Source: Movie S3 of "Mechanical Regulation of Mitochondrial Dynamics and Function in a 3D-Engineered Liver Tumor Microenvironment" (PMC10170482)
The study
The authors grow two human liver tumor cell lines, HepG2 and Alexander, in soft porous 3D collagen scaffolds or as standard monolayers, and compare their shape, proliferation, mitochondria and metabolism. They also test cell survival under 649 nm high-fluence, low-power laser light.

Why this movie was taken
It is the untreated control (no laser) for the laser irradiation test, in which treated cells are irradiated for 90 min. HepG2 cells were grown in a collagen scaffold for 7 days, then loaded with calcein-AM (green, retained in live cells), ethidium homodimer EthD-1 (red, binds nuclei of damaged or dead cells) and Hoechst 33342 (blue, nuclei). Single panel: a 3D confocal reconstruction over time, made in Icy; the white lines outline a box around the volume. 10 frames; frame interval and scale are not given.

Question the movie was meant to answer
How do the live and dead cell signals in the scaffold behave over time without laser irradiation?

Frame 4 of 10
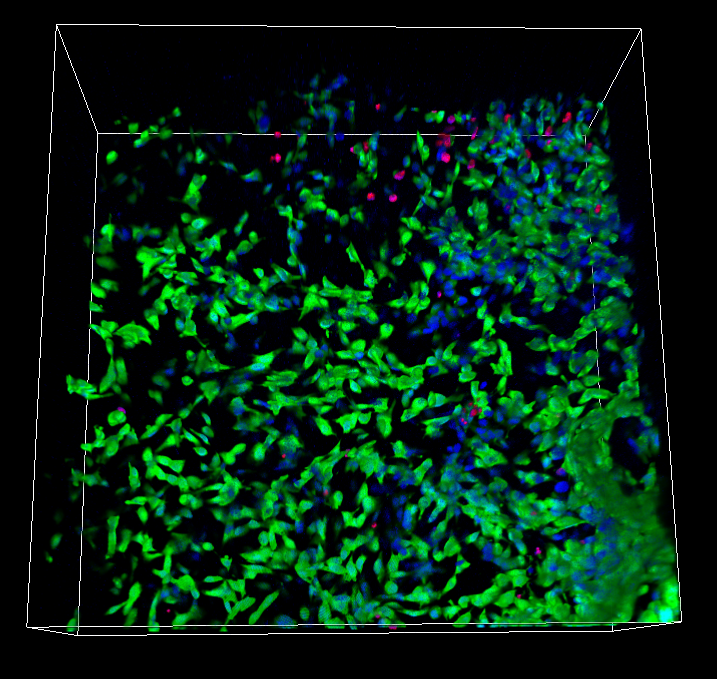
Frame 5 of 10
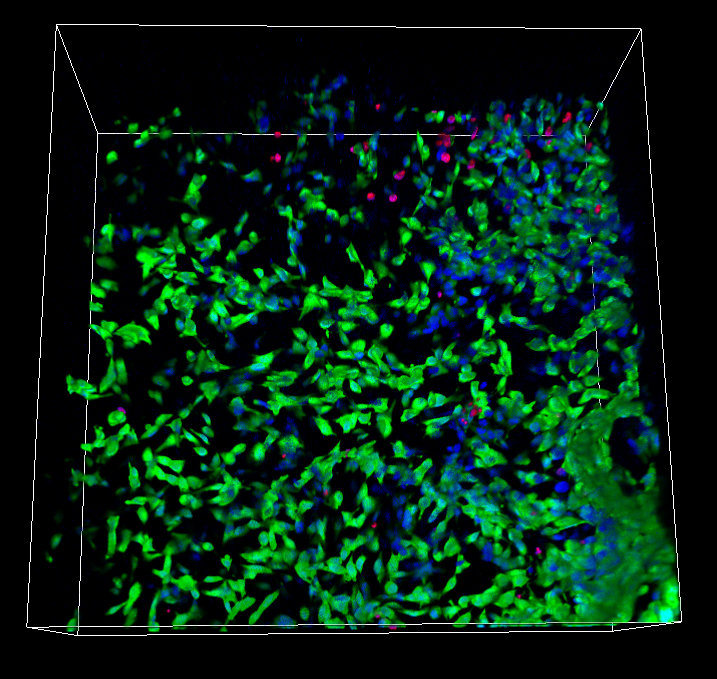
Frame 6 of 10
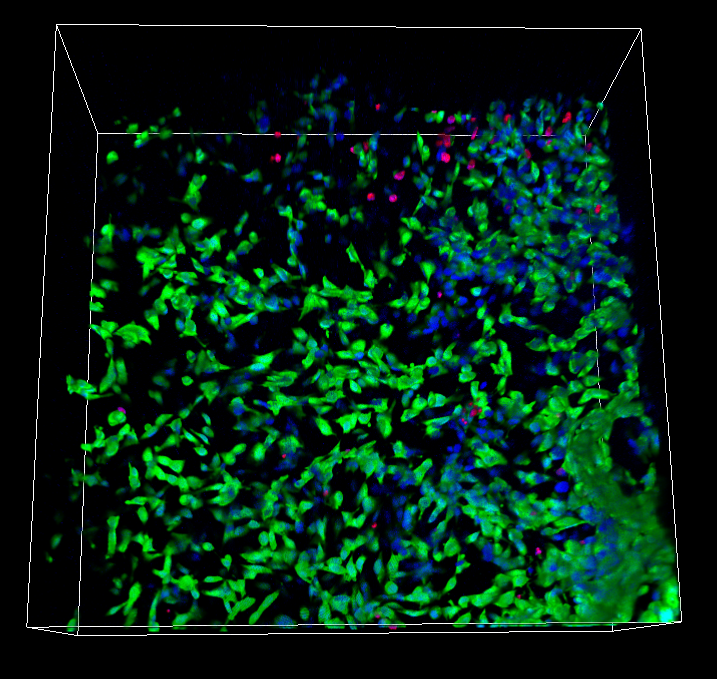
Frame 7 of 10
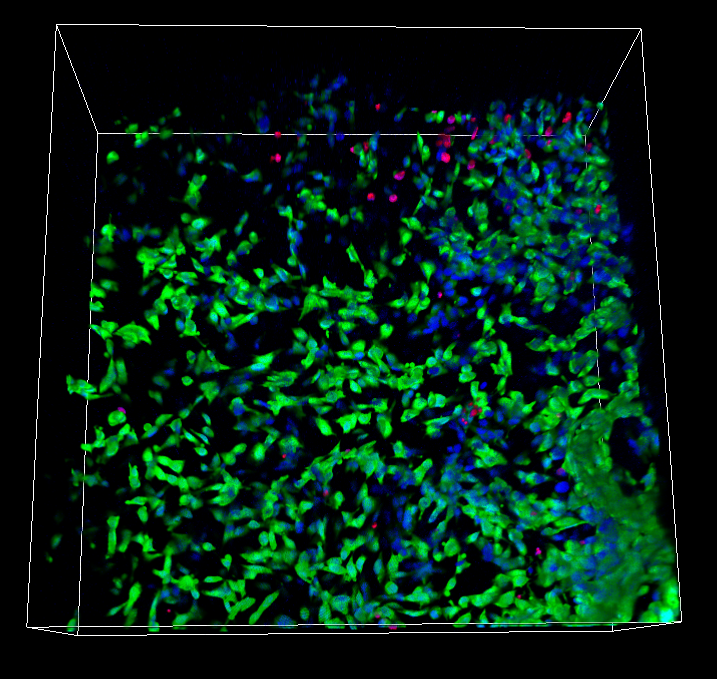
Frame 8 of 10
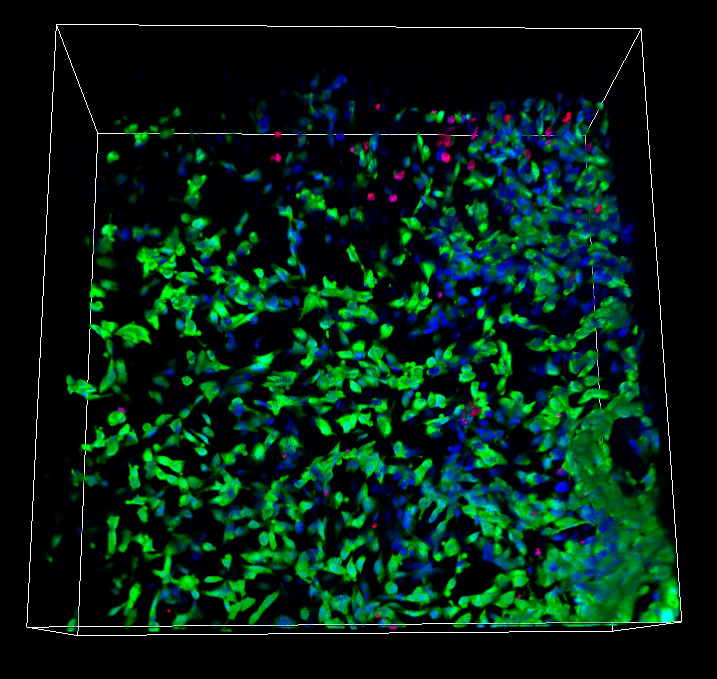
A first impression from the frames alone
Accelerating, widespread blebbing in the control without laser. Frames: the first smooth, calcein-filled bud appears in frame 4. About ten are counted in frame 5, about fifty in frame 7 and about 150 in frame 10, on many separate cells, with almost no EthD-1 in them. The background describes this only as an untreated live/dead control, and a live/dead count would miss the response because the blebbing cells still score as live. Inference: the delayed start followed by acceleration suggests a shared, cumulative stress crossing a threshold, such as light exposure with dyes loaded, temperature, pH, oxygen or dye toxicity. It also means part of any blebbing in laser-treated cells could be due to imaging or handling.

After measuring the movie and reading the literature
Untreated liver tumor cells slowly sprout membrane blebs
In one no-laser control movie, round bulges appeared next to about 54 of 262 live-stained liver tumor cell patches and remained in later frames, without taking up the dead-cell dye; why they form was not tested.

HepG2 cells in this no-laser control do bleb; what makes them do so is untested. No unexposed field, light-dose series, dye-free group or temperature/pH log exists in the files, and every claim about cause below is inference.

Seen: the cells examined are bud-free in frames 1-3, then rounded calcein-filled buds emerge from edges and tips, enlarge and stay. Counting only round green that appears where frame 1 was black gives 0, 0, 2, 7, 12, 23, 47, 60 and 74 in frames 2-10, beside 54 of 262 automatic cell patches. A looser count reaches 151, like the first reader's 150, but includes rounding and edge shifts. Acceleration is not robust: the strict curve steepens until frame 8, the loose one is near-linear after frame 4. None of 74 buds contains EthD-1, although red objects in the field rose from 49 to 73. Drift is at most 0.1 px.

Figure 5D prints this field as HepG2 control at 0 and 90 min, so frames are probably 10 min apart. Buds lasting several frames suggest injury blebs, not motility blebs, which retract within minutes (established knowledge); cycling between frames cannot be excluded. In the laser-treated HepG2 movie similar buds precede calcein loss and EthD-1 entry. That control cells are on the same path more slowly is inferred.

The likely reading is sublethal stress in a dye-loaded, repeatedly imaged preparation. Several results do not favour a simple version. Alexander control cells, imaged by the same stated method, show no clear buds, though they are displayed larger and more clustered. Bud-bearing patches have weaker Hoechst signal and lost slightly less calcein than others, and calcein near buds fell no more than elsewhere. Their brighter starting calcein is confounded, because buds show better on bright cells. A time-reversed count exceeded the forward one, but fading makes it uninformative.

I found no mention of blebs in the passages read. Figure 5E plots dye intensity, which is blind to shape, so the movie adds a caveat rather than a contradiction; the laser effect on HepG2 death remains far above the control in these movies (1095 versus 73 red objects at frame 10). Blebbing as a sign of photodamage and live/dead counting as a blunt readout are already in print (PMC8718804). What remains is one unreported instance. The deciding test is matched scaffolds imaged only at 0 and 90 min, with and without dyes, in a controlled chamber.

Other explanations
Rivals are not mutually exclusive and none is separable here.
1. Environment during imaging (temperature, CO2/pH, oxygen, osmolarity, energy loss): about 0.3. For: field-wide delayed onset. Against: no direct evidence; Alexander control not affected. Untested.
2. Dye toxicity without light: about 0.1. Against: same dyes in Alexander control. Untested.
3. Early apoptosis or baseline scaffold death: about 0.1. For: red objects rise 49 to 73. Against: 0 of 74 buds carry EthD-1; no apoptosis stain and the movie ends.
4. Physiological motility blebbing: about 0.05. Against: buds persist and cells hardly move; frames too sparse to exclude cycling.
5. Rendering, thresholding or unmasking artefact: about 0.02 for the buds as a whole; real for part of the lenient count. Against: growth into black space.
6. Mislabelled movie: about 0.02; the same field is printed as HepG2 Control in Fig. 5D.

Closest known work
PMC8718804 (opened at passages) is nearest: PC3 blue-light study naming blebbing as an insensitive morphological sign of phototoxicity and live/dead counts as insensitive too. Same: both general ideas. Left as new: only the unreported instance, HepG2 in collagen scaffold, with a time course in a published control.
PMC11468280 (opened at passages): Hoechst 33342 above nanomolar levels impairs proliferation over days; no acute blebbing in the passages returned.
PMC4611486 (abstract only): light damage tested against wavelength, dose, temperature, label and cell line.
PMC12738901 (abstract only): dose-dependent phototoxicity by division and size readouts.
PMC10778383 (abstract only): unequal induced blebbing among HT1080 cells.
Searches on hepatocyte blebs and HepG2 calcein blebbing returned no closer match.

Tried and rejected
Lenient detector as bleb count: edge shifts and, in Alexander, unmasked cells. Time-reversed count as null: gave 145 in this movie, more than the forward 74, but fading and cell shrinkage create black pixels, so it is uninformative rather than supportive. Detector count in HepG2 laser (242 at frame 2): tiles mostly show shifted edges; judged by eye instead. Hoechst loading as cause of the blue rise: not supported. Hoechst brightness as predictor: opposite direction, confounded. Calcein leakage near buds or in bud patches: not found; loss was equal or smaller.

